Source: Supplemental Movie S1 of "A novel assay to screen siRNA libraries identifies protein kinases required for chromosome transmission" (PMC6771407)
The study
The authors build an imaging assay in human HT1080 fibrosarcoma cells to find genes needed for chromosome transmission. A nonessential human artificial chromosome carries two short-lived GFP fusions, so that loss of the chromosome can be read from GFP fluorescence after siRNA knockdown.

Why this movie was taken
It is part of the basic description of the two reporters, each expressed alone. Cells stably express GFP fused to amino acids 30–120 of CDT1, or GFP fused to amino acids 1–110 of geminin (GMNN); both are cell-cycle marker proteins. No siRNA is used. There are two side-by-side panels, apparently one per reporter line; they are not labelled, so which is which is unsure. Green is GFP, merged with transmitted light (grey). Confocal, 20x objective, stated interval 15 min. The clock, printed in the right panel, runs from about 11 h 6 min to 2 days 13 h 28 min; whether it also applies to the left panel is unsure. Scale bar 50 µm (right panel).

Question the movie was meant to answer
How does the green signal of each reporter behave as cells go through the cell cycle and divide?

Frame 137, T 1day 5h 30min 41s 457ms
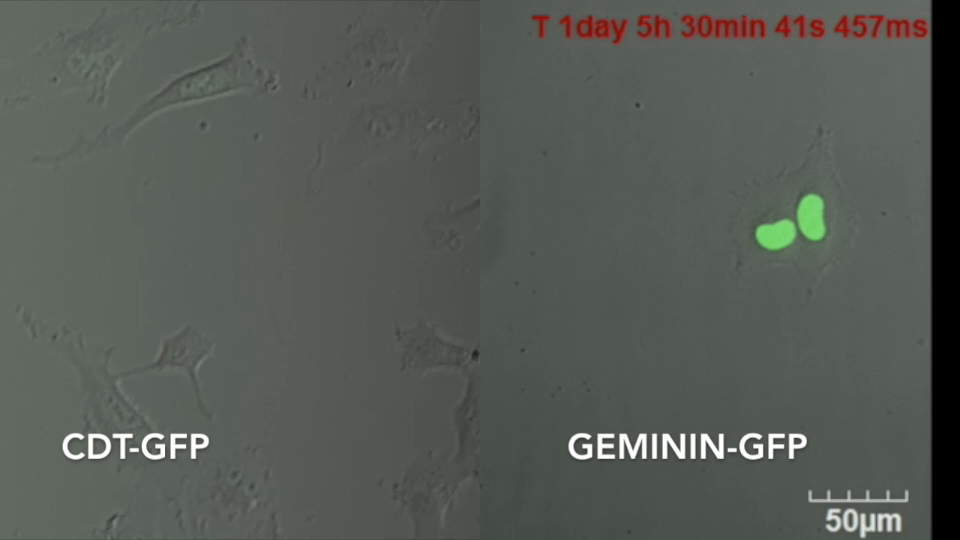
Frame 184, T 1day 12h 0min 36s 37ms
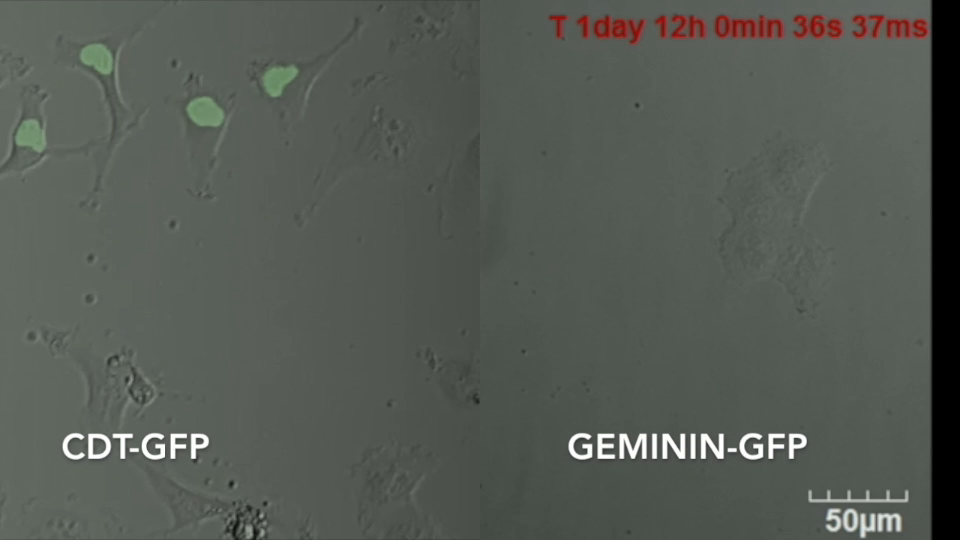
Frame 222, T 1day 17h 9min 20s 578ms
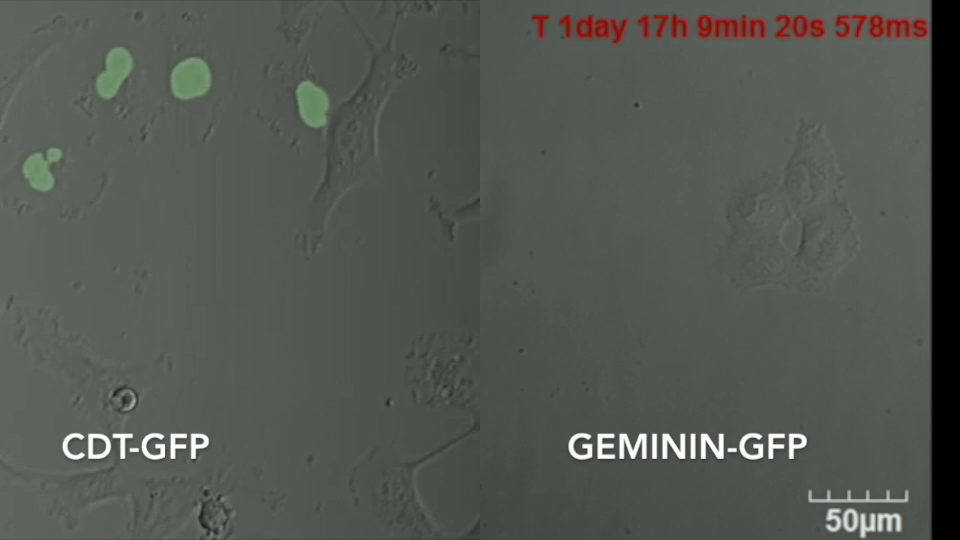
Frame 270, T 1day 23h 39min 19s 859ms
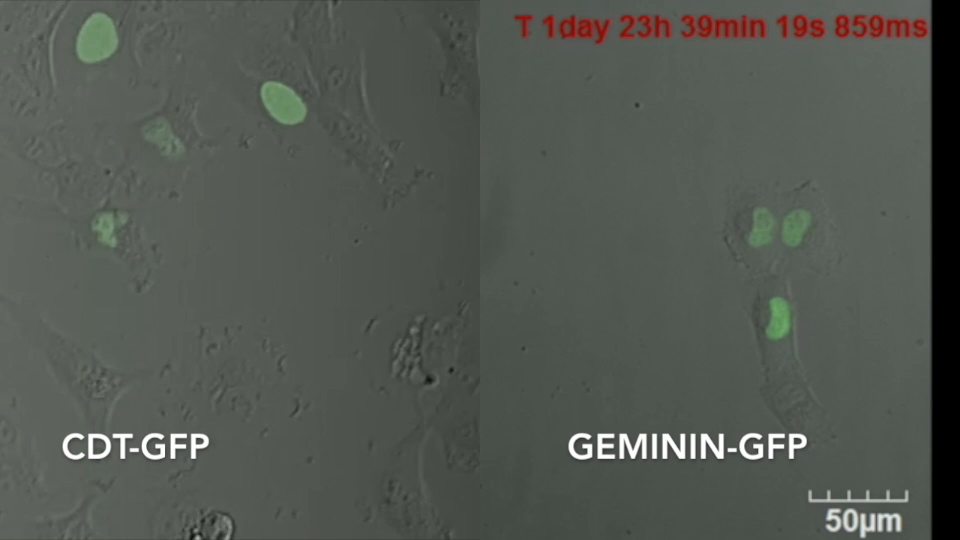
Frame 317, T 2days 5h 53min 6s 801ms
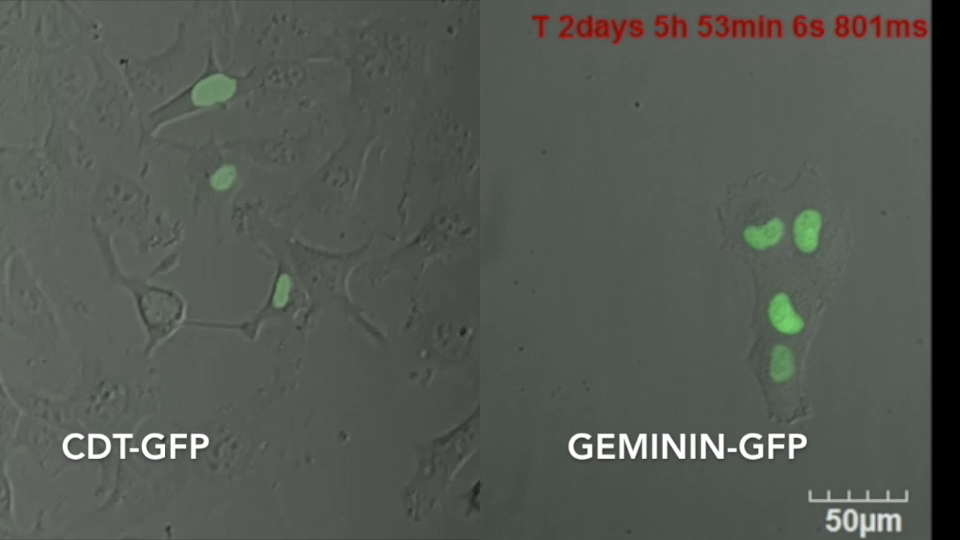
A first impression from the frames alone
CDT1-GFP returns before mitosis and fills the mitotic cell. Frames show nuclei fading to a trace, a weak nuclear glow returning in still-spread cells (frames 137-149), then GFP throughout rounded cells (frames 308, 319, 356) and in all daughters. The 30-120 fragment is usually expected to stay low through S, G2 and M because it is an SCF-Skp2 target. Return while the cell is still interphase-shaped cannot be blamed on rounding alone. Inference: degradation weakens in G2, or synthesis outruns it. A GFP-positive cell is then not necessarily in G1.

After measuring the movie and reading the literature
A G1 marker also lights up dividing cells
In one hand-picked bright cell line, a green marker meant to label only the stage before DNA copying filled all 6 dividing cells examined, and in 2 of 5 cells followed it clearly began to return up to two hours before the cell rounded up to divide.

CDT1(30-120) fused to GFP is used as a G1 marker because SCF-Skp2 should destroy it from S phase onward. The paper says so and draws its mitotic cells grey. The movie shows otherwise in this clone.

Limits first. Nothing here tests mechanism: there is no half-life, Skp2 depletion or phase marker. The only partial repeat goes against a general effect. In S2, where a HAC carries both reporters, daughters are dark for about ten file frames in both mitoses measured, and in four more by eye.

All six marked mitoses in the CDT1 panel had GFP through the round cell. Five cells were tracked from bright interphase. Four faded to background or near it and one to about a quarter; all five rose again around division. Cell E, never dark, rose five-fold to above its pre-fade amount. Dark neighbours gained nothing on rounding (peak 1.0 or less), and geminin totals did not jump. A real net rise around mitotic entry is therefore likely.

The first reader's stronger point, return while the cell is still spread, holds clearly in two of five cells, about 1.8 h (A) and 0.8 h (C) before rounding. Both exceed the 99th percentile of dark cell areas. B is marginal, D had no signal until it contracted, and E had no clear lead. A and C were becoming narrow, so thickening above a display threshold may supply part of that glow. Nor are all daughters bright at once: all twelve are green, but the founder's and D's dip before recovering.

The likeliest cause is accumulation late in the cycle in strongly expressing cells. The authors imaged their brightest clones, and the HAC cells behave differently. Whether destruction slows or synthesis outruns it is open, and integration site or copy number could also account for the difference (inference).

The surprise is limited. Endogenous CDT1 returns from late S phase and is high in mitosis (PMC7473519). The CDT1 reporter appears in drug-arrested mitotic HeLa-Fucci cells (PMC4696839), and its loss is delayed in chicken cells (PMC13705591). What I did not find in print is its appearance at or shortly before rounding in untreated cells. For this paper the consequence is small: the HAC assay wants GFP throughout the cycle. But Figure 1B does not describe these CDT1-GFP cells, and a green cell here is not necessarily in G1.

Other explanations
1. Thickening plus display clipping: a dim residual pool crosses display threshold as the cell narrows. About 30% for the pre-rounding glow in A and C, about 10% as the whole cause of the mitotic signal. For: A and C narrow as the glow appears; D shows none before contraction. Against: E, measurable throughout, rises 5-fold. Not testable here without z-stacks.
2. Autofluorescence or an optical effect of rounding: under 3%. Dark rounding cells show peaks of 1.0 or less.
3. Swapped panels: under 2%. The right panel loses GFP at division and regains it about 6 h later, as geminin should.
4. Altered or PIP-type degron making it behave like Fucci(CA): about 5%. Against: in A and C return comes within about 2 h of rounding, and the stated fragment is 30-120. Clone sequence not reported.

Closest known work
Nearest: PMC4696839 (opened, passages). HeLa-Fucci cells held in M phase by KPU-300 start green-only and later gain abnormal red, the CDT1-reporter colour. Same: CDT1 reporter appearing in mitosis. Differs: drug arrest, late onset, HeLa. It cites Honda-Uezono 2012 (not opened).
- PMC7473519 (opened, passages): endogenous CDT1 accumulates from late S and reaches a G1-like level by mitosis. Full-length endogenous protein, not the 30-120 reporter.
- PMC13705591 (opened, passages): CDT1(30-120) loss is delayed in chicken DF1 cells; Fucci(SA) follows DNA content less faithfully than Fucci(CA). No pre-mitotic return in the passages read.
- PMC10958192 (opened, passages): Fucci(SA)/(CA) designs, also in HT1080; no mitotic return of the SA probe in the passages read.
- PMC4370595 (search summary only): CDT1 begins to accumulate in M phase.
Left as new: the reporter's appearance at or shortly before rounding in untreated cells of one HT1080 clone.

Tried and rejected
- Rounding alone as the whole cause: rejected with dark rounding neighbours and geminin cells.
- Repeated or blended frames: present, do not create multi-hour trends.
- Noise from cell texture: tested with 300 dark cell discs per window; A and C exceed the 99th percentile, B marginal.
- "All daughters bright at once": narrowed. Founder and D daughters dip before recovering.
- "Nuclear glow in still-spread cells" as a general statement: narrowed to 2 of 5.
- G1-to-mitosis ratios: low confidence, since bright G1 nuclei look flat-topped in the display.
- Reporter lasting into S phase: not claimed; half-fade to rounding is about 7.3, 5.4, 4.8, 6.2 and 2-3 h (A-E) against about 13 h of geminin-GFP in the other line, but lines differ and there is no S marker.

